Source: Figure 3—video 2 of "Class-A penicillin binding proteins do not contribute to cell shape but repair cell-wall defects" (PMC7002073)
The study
The authors vary the levels of the cell-wall-building enzymes PBP1a and PBP1b in E. coli, and test what these enzymes do for cell shape and cell-wall integrity, including during and after interruption of the supply of cell-wall (peptidoglycan) precursors.

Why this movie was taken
MreB belongs to another wall-building machinery, the Rod complex, and its motion is used as a readout of wall synthesis. Cells carry MreB fused to GFP at its native locus. Left: phase contrast; right: MreB-GFP fluorescence (grey) with computed spot trajectories overlaid in blue. Top row: untreated cell. Middle: D-cycloserine, which blocks precursor production (1 mM in the paper's experiments), 20 min time point. Bottom: mutant unable to make the wall component mDAP, deprived of it, 30 min time point. Fluorescence is focused 250 nm below the cell's central plane, near its bottom surface. Methods give one image every 2 s; printed clock 0 to 98 s. Scale bar length not stated.

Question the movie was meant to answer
How do MreB-GFP spots move in untreated cells and under each of the two treatments?

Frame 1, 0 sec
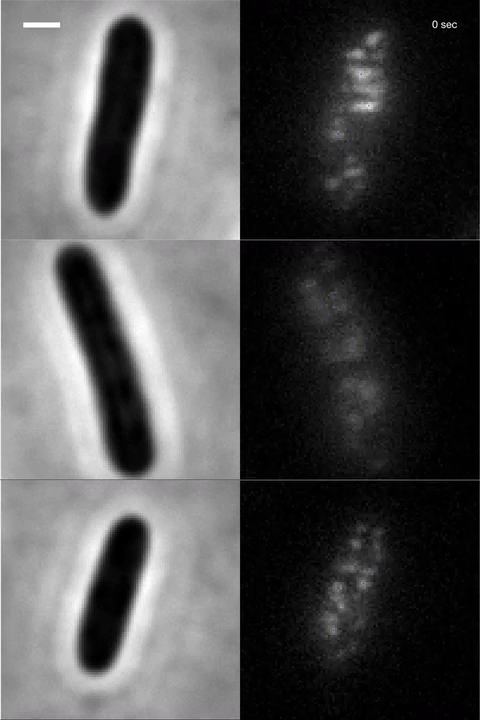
MreB, a bacterial actin homologue, forms short filaments on the inner face of the cytoplasmic membrane, where they associate with the Rod complex, including the glycan polymerase RodA and the crosslinking enzyme PBP2. From other work, synthesis itself drives the motion: as these enzymes add lipid II-derived strands to the wall, the complex is pushed around the cell circumference, and MreB's curved filaments help orient it. Directed MreB movement therefore reports active Rod synthesis. D-cycloserine blocks production of the D-Ala-D-Ala end of the precursor's peptide, while mDAP deprivation removes its third residue, so both should starve the enzymes of substrate by different routes.

All three cells are still intact rods, with no bulges or lysis, so the existing wall is holding turgor and shape. In the untreated cell, MreB forms bright patches and short bars, several lying across the long axis, as expected for circumferential filaments. The D-cycloserine cell has fainter, more diffuse MreB with few distinct spots, possibly from partial filament loss, though a focus or expression difference could look similar. The mDAP-deprived cell keeps many discrete spots, so MreB assemblies persist without normal precursor supply. The tracks are only starting points, so whether these assemblies are moving is still unknown.

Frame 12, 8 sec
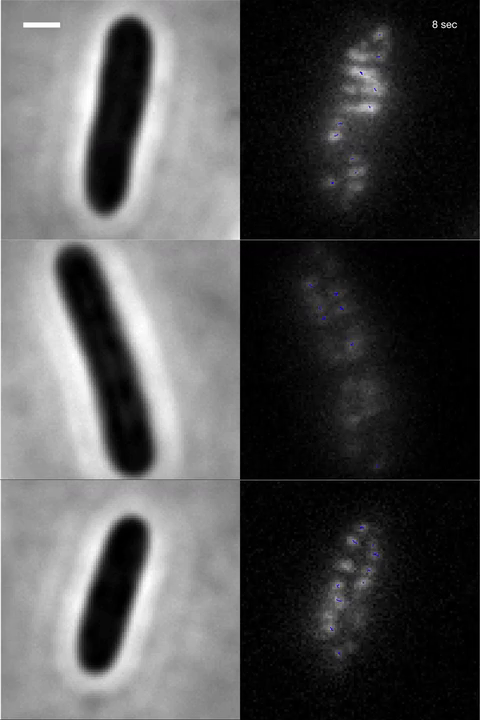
MreB assemblies in the untreated cell are already rearranging within 8 s, while those in the mDAP-deprived cell mostly hold their places. In the untreated cell, the bars near mid-cell and toward one end lengthen and shift across the cell's width, merging into a partly zigzag pattern. This fits filaments being carried around the circumference by active Rod synthesis, though neighbouring filaments overlapping or entering focus could add to it.

In the mDAP-deprived cell, nearly every spot can be recognised throughout, and the tracks only jitter locally, as expected for filaments that stay membrane-bound but lack a synthesis-driven push. One untracked spot there brightens without moving, so MreB may still be exchanging locally. The D-cycloserine cell also has several trackable spots with little displacement. Its signal looks dimmer than at the start, but the background dims with it, so this is largely a change in displayed brightness and not evidence that MreB is being lost.

Rod complexes in other work move only tens of nanometres per second (anticipated range 10-40 nm/s, PMC7089770), so even active ones would leave short tracks by now. Arrest is not yet established.

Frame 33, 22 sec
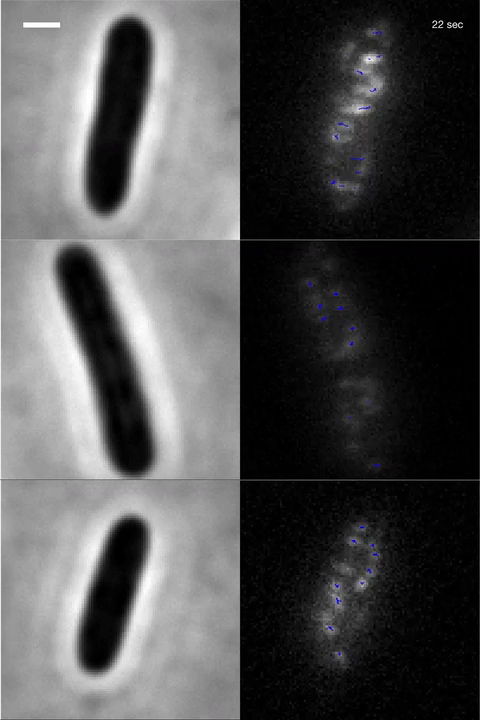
Rod complexes in the untreated cell are now showing directed motion: several MreB tracks have grown into short lines running across the cell's width, as expected if strand insertion is pushing the filaments around the circumference. Near one pole, an MreB patch extends across the cell until it meets a spot at the opposite edge, while the zigzag nearer the other pole partly breaks up as its filaments shift relative to one another. Not every assembly advances. A few tracks stay knotted, perhaps complexes that are paused or not synthesising, or filaments near the cell's edge, where circumferential motion runs largely along the line of sight.

In both precursor-starved cells, the tracks remain compact clusters with no shared direction, although they have had the same time to lengthen. The mDAP-deprived cell keeps nearly the same arrangement of spots, so its filaments probably remain assembled but unpropelled. The D-cycloserine cell looks similar, though its faint signal makes spots harder to follow.

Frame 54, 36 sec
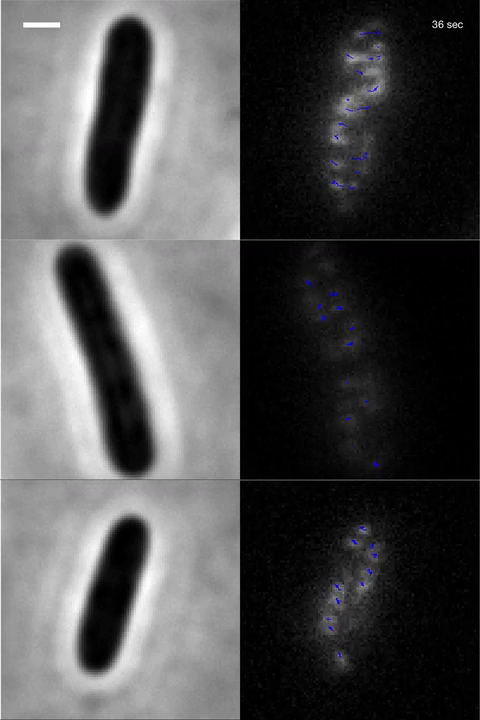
Rod complexes in the untreated cell keep travelling around the circumference. The longest MreB tracks, including one beside a pole, now span up to about half the cell's width. If the cell is roughly 1 µm wide, that is on the order of 10-20 nm/s, within the range reported for synthesis-driven motion (about 14 nm/s for MreB in wild-type cells, PMC7719821). The tracks do not share one heading: the complex beside the pole crosses in one direction while others, in the opposite half, cross the other way. Rolling or drift of the whole cell would carry all spots together, so these complexes are moving independently. One track in the opposite half advances toward the cell edge and hooks there, probably where the filament follows the curving membrane out of the focal plane. New tracks start near the other edge, and a band has formed across the cell near the first pole, so filaments are probably also rotating into view.

The starved cells show no comparable transport: after 36 s their tracks are still small knots. The mDAP-deprived cell keeps most of its spots in place, though a faint untracked one fades. Since two different precursor blocks give the same stalling, substrate shortage is a more likely cause than a side effect of the drug. The D-cycloserine cell's spots are faint, so its tracks are the weaker evidence, but their arrangement also persists.

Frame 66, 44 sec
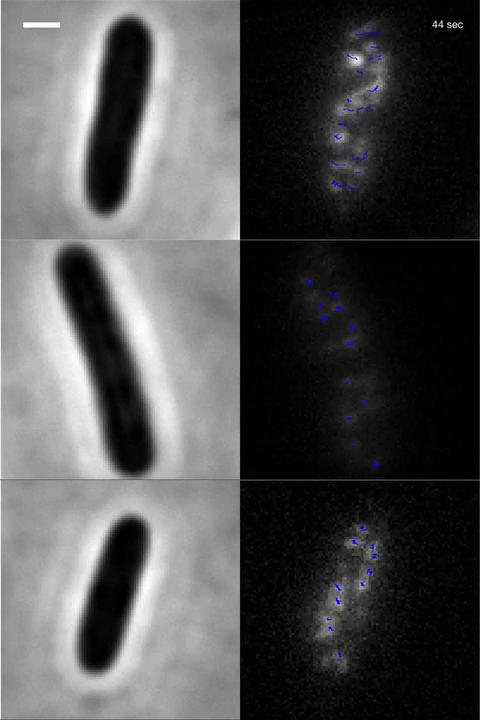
Rod complexes in the untreated cell continue to carry MreB around the circumference, and the pattern turns over within seconds. The band that had formed near one pole draws into a compact, brighter focus toward one side of the cell. Its filaments are probably converging or overlapping there, or curving up the side wall so that more MreB-GFP lies along the line of sight; local assembly could also contribute. In the opposite half, a track that was a short stub has lengthened into a line across the cell's width, so another complex is advancing, while nearby tracks remain knotted.

The mDAP-deprived cell's tracked filaments still only jitter. A faint patch emerges beside the spot nearest one pole, so some MreB may still exchange or assemble without directed transport. The D-cycloserine cell gains a short new track near one pole, too brief and dim to show movement; its older tracks stay compact.

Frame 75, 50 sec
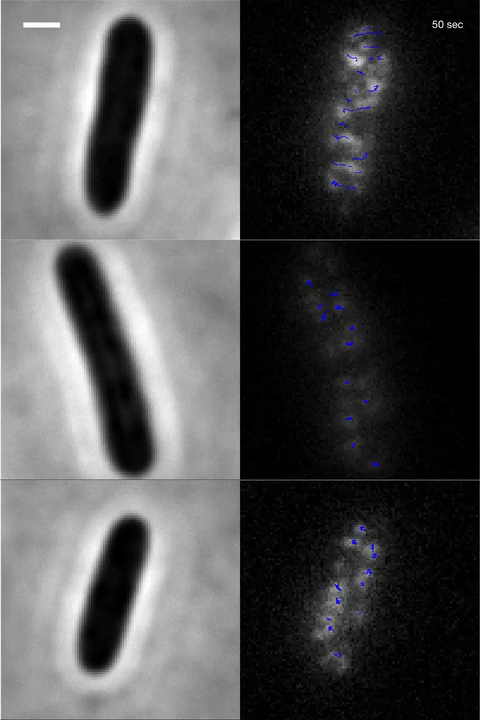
A Rod complex that had seemed stalled in the untreated cell is now advancing. In the half away from the bright polar focus, a compact MreB spot near the cell edge, whose track was a knot at 44 s, stretches into a bar across the cell, and its track runs out toward the cell's midline. If the cell is about 1 µm wide, it moves very roughly 20 nm/s, consistent with synthesis-driven motion. So a knotted track need not mean an inactive complex: it may have paused and resumed strand insertion, or come down the side wall, where its travel was hidden along the line of sight. Overlap with MreB on the other side could exaggerate the stretching. Nearby, the zigzag band opens a gap as its filaments separate.

Both starved cells still lack transport after 50 s. Their older tracks only thicken in place, and a short new track in the mDAP-deprived cell is too brief to interpret.

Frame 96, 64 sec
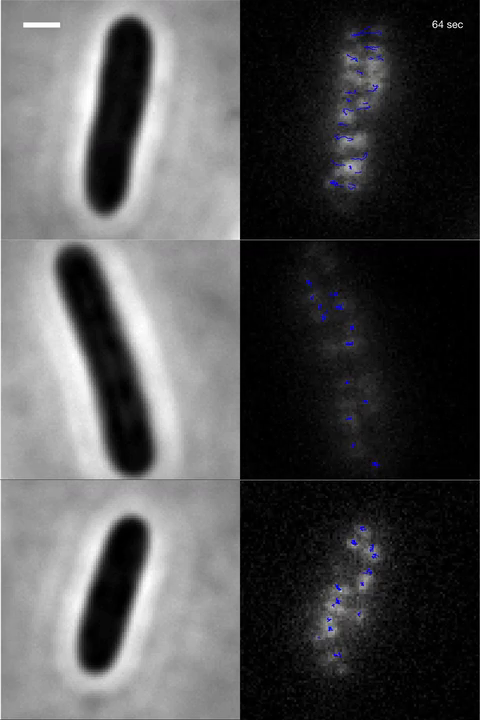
Rod complexes in the untreated cell keep redistributing MreB. The bright focus near one pole spreads out and dims over about 12 s, while patches toward the opposite pole take a larger share of the cell's signal and a compact new track develops there. Bleaching alone would not brighten one end relative to the other, so the focus was probably a transient overlap of filaments. At about 20 nm/s they would move roughly 240 nm in that time, enough to separate, although rotation out of focus or disassembly could contribute. Near mid-cell, a track that was a stub lengthens across the width, so another complex is advancing.

In the mDAP-deprived cell, tracked filaments hold their places, but one faint spot becomes clearer while the weak untracked patch at the opposite edge fades. In the D-cycloserine cell, the diffuse MreB that already lay beside the tracked spot near mid-cell stands out more clearly from its surroundings, so the two read as a transverse band, yet the tracked spot within it stays put. MreB may therefore still assemble or exchange locally without precursors, though focus or noise could explain such weak changes. Directed transport remains absent in both.

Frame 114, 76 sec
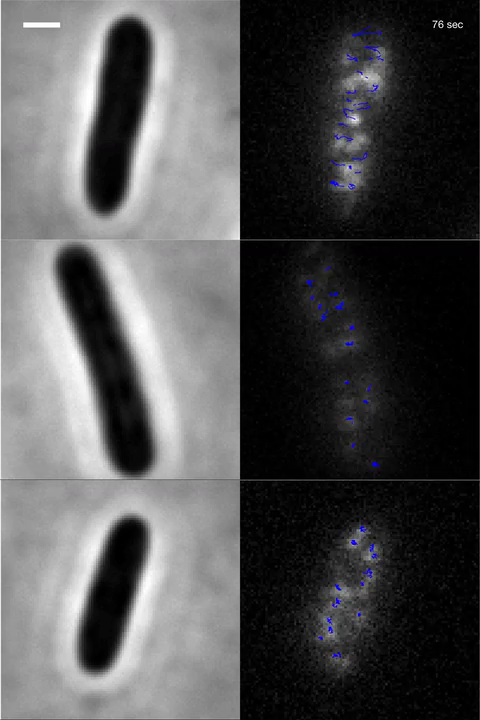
Rod complexes in the untreated cell are still moving MreB, and a new local concentration forms near mid-cell. From about 70 s, MreB there tightens into a compact focus that is bright by 76 s, while a neighbouring track lengthens and bends toward it, partly along the cell axis. The two tracks beside it stay nearly parallel across the cell, so the bend probably reflects overlapping filaments pulling the computed spot centre off course rather than a complex turning lengthwise. Convergence of filaments or local assembly could both produce the focus. Toward one pole, diffuse MreB sharpens into an oblique band; on the other side of mid-cell, a broad band splits into a zigzag, as expected if its filaments move independently.

The mDAP-deprived cell's older tracks remain knots, although some spots dim, perhaps through bleaching or subunit loss. The D-cycloserine cell gains short tracks, one near a pole and one along a side, but none crosses the cell. Through 76 s, then, starvation has not abolished MreB assemblies, only their visible sustained transport.

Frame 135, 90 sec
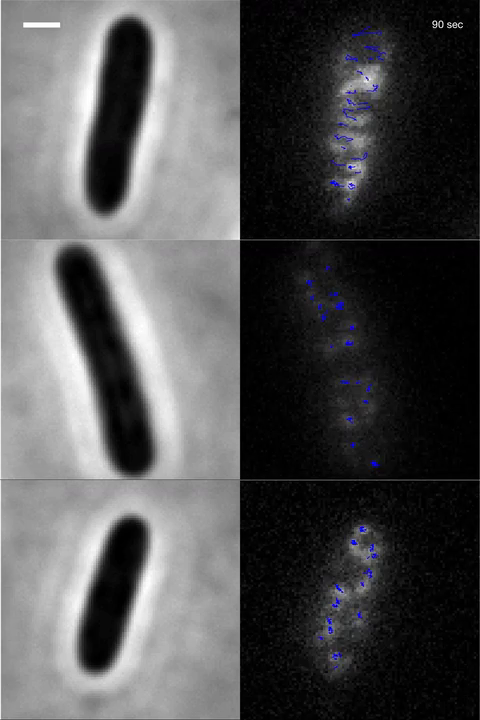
Rod complexes in the untreated cell keep reshuffling MreB. The compact mid-cell focus lasts until about 84 s, then fades into a broader band by 90 s. Like the earlier polar focus, it was therefore probably a transient meeting of filaments, although disassembly or loss of focus could also disperse it. Toward one pole, MreB peaks as a bright spot near 82 s and then draws out into an oblique band. Near the opposite pole, a new short track appears from about 80 s and MreB signal extends further toward the tip, through filament arrival or local assembly. Two knotted tracks nearby still do not advance, so even with normal precursor supply some assemblies remain non-motile for long periods. This agrees with earlier tracking in which only about a third of MreB patches in E. coli growing in rich medium moved directionally (PMC5467245).

The mDAP-deprived cell's filaments still jitter in place, their tracks thickening rather than lengthening. The D-cycloserine cell gains a few short tracks near mid-cell and in one half, probably faint spots newly detected, and none shows sustained travel. The starvation arrest thus holds through 90 s.

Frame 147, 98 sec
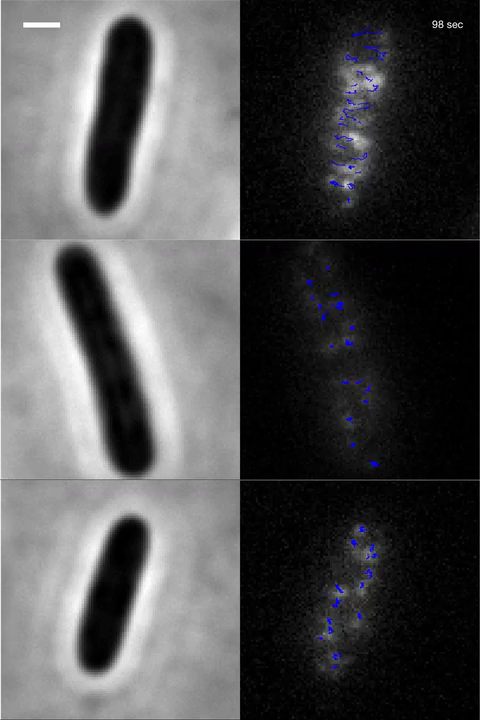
Rod complexes in the untreated cell keep moving MreB to the end of the recording. The oblique band toward one pole breaks into two patches lying side by side across the cell. In the other half, between mid-cell and the pole, a broad patch tightens into a bright focus by 96-98 s. Like the earlier foci, it probably marks filaments meeting, though local assembly could also brighten it. Beside it, a stub grows into a short line across the cell, so another complex is advancing. Most of the other tracks gain little, some because they ended earlier and simply stay drawn.

Both starved cells remain arrested. The mDAP-deprived cell's spots keep their places; they look dimmer at the very end, but its background darkens with them, so this does not show filament loss. Its one slightly elongated track, near mid-cell, does not advance. The D-cycloserine cell is essentially unchanged.

Over 98 s, MreB assemblies show sustained travel around the circumference only in the cell with a normal precursor supply; without it they persist but stall, most simply because RodA and PBP2 lack substrate. This is one cell per condition, and tracks show transport, not synthesis directly. Whether stalled Rod motion alters cell shape cannot be judged here, because the phase images are stills that do not follow the cells through the recording.

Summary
MreB filaments lie under the cytoplasmic membrane and move with the Rod complex. From other work, strand insertion by RodA and PBP2 drives this motion, so it depends on precursor supply. In the untreated cell, MreB patches were rearranging by 8 s, and by 22 s several tracks ran across the cell's width. By 36 s the longest spanned up to about half the width, very roughly 10-20 nm/s if the cell is 1 µm wide, close to the roughly 14 nm/s reported for wild-type MreB (PMC7719821). Tracks crossed in opposite directions at the same time, so the cell was not simply rolling or drifting. At 50 s a previously knotted track advanced, while others stayed knotted. Transient bright foci formed near one pole (44 s), at mid-cell (76 s) and in the other half (98 s), probably where filaments met. In the D-cycloserine and mDAP-deprived cells, MreB assemblies persisted, but their tracks stayed compact to 98 s, none spreading over more than about a quarter of the cell's width. The phase images are single stills: they show that all three cells were rods, not whether shape held during the recording. In the study's separate D-cycloserine movie, cells are still rods at about 20 min and the first clear lysis comes near 28 min, so MreB stalls here, at 20 min, around a time when rods can still be intact.

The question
In the untreated cell, many MreB-GFP spots move directionally across the cell, roughly perpendicular to its long axis and in both directions, while some only jitter. Under either treatment, spots jitter in place and show no sustained travel. The frames at 22, 50, 76 and 98 s show this best: untreated tracks become lines, while starved tracks thicken into knots. The contrast is clear for the mDAP-deprived cell, whose spots stay distinct. It is somewhat less secure for the faint D-cycloserine cell, although its overall MreB pattern also stays in place. Overall dimming or brightening in the starved cells is partly a matter of display, since the background changes too, and should not be read as MreB loss or gain. As a qualitative answer for these three cells, the movie is clear. It does not show how quickly motion stopped, how cells vary, or that missing substrate is the direct cause.

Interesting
1. Moving and non-advancing MreB assemblies coexist in the untreated cell (22-98 s), and one apparently switches at 50 s. Rod complexes may pause, or lack an active synthase; in other work, single bound PBP2 molecules switch between immobile and persistently moving states (PMC7089770). I am fairly sure of the coexistence, less of the switch, since motion up the side wall would be hidden. Test: TIRF imaging of MreB with labelled PBP2 or RodA, classifying motion along each track.

2. Bright MreB foci form and disperse in the untreated cell, rising over about 10-15 s and fading over about 10-20 s. Filaments may be crossing, or assembling locally. The foci are visible, but their cause is uncertain. Test: super-resolution or single-molecule imaging of sparsely labelled MreB.

3. MreB is fainter and more diffuse in the D-cycloserine cell than in the mDAP-deprived one from 0 s. The two blocks may affect filament assembly differently. Confidence is low: there is one cell each, at 20 versus 30 min, and focus or display scaling may differ. Test: matched time courses in many cells, measuring the filament-bound fraction and total MreB.

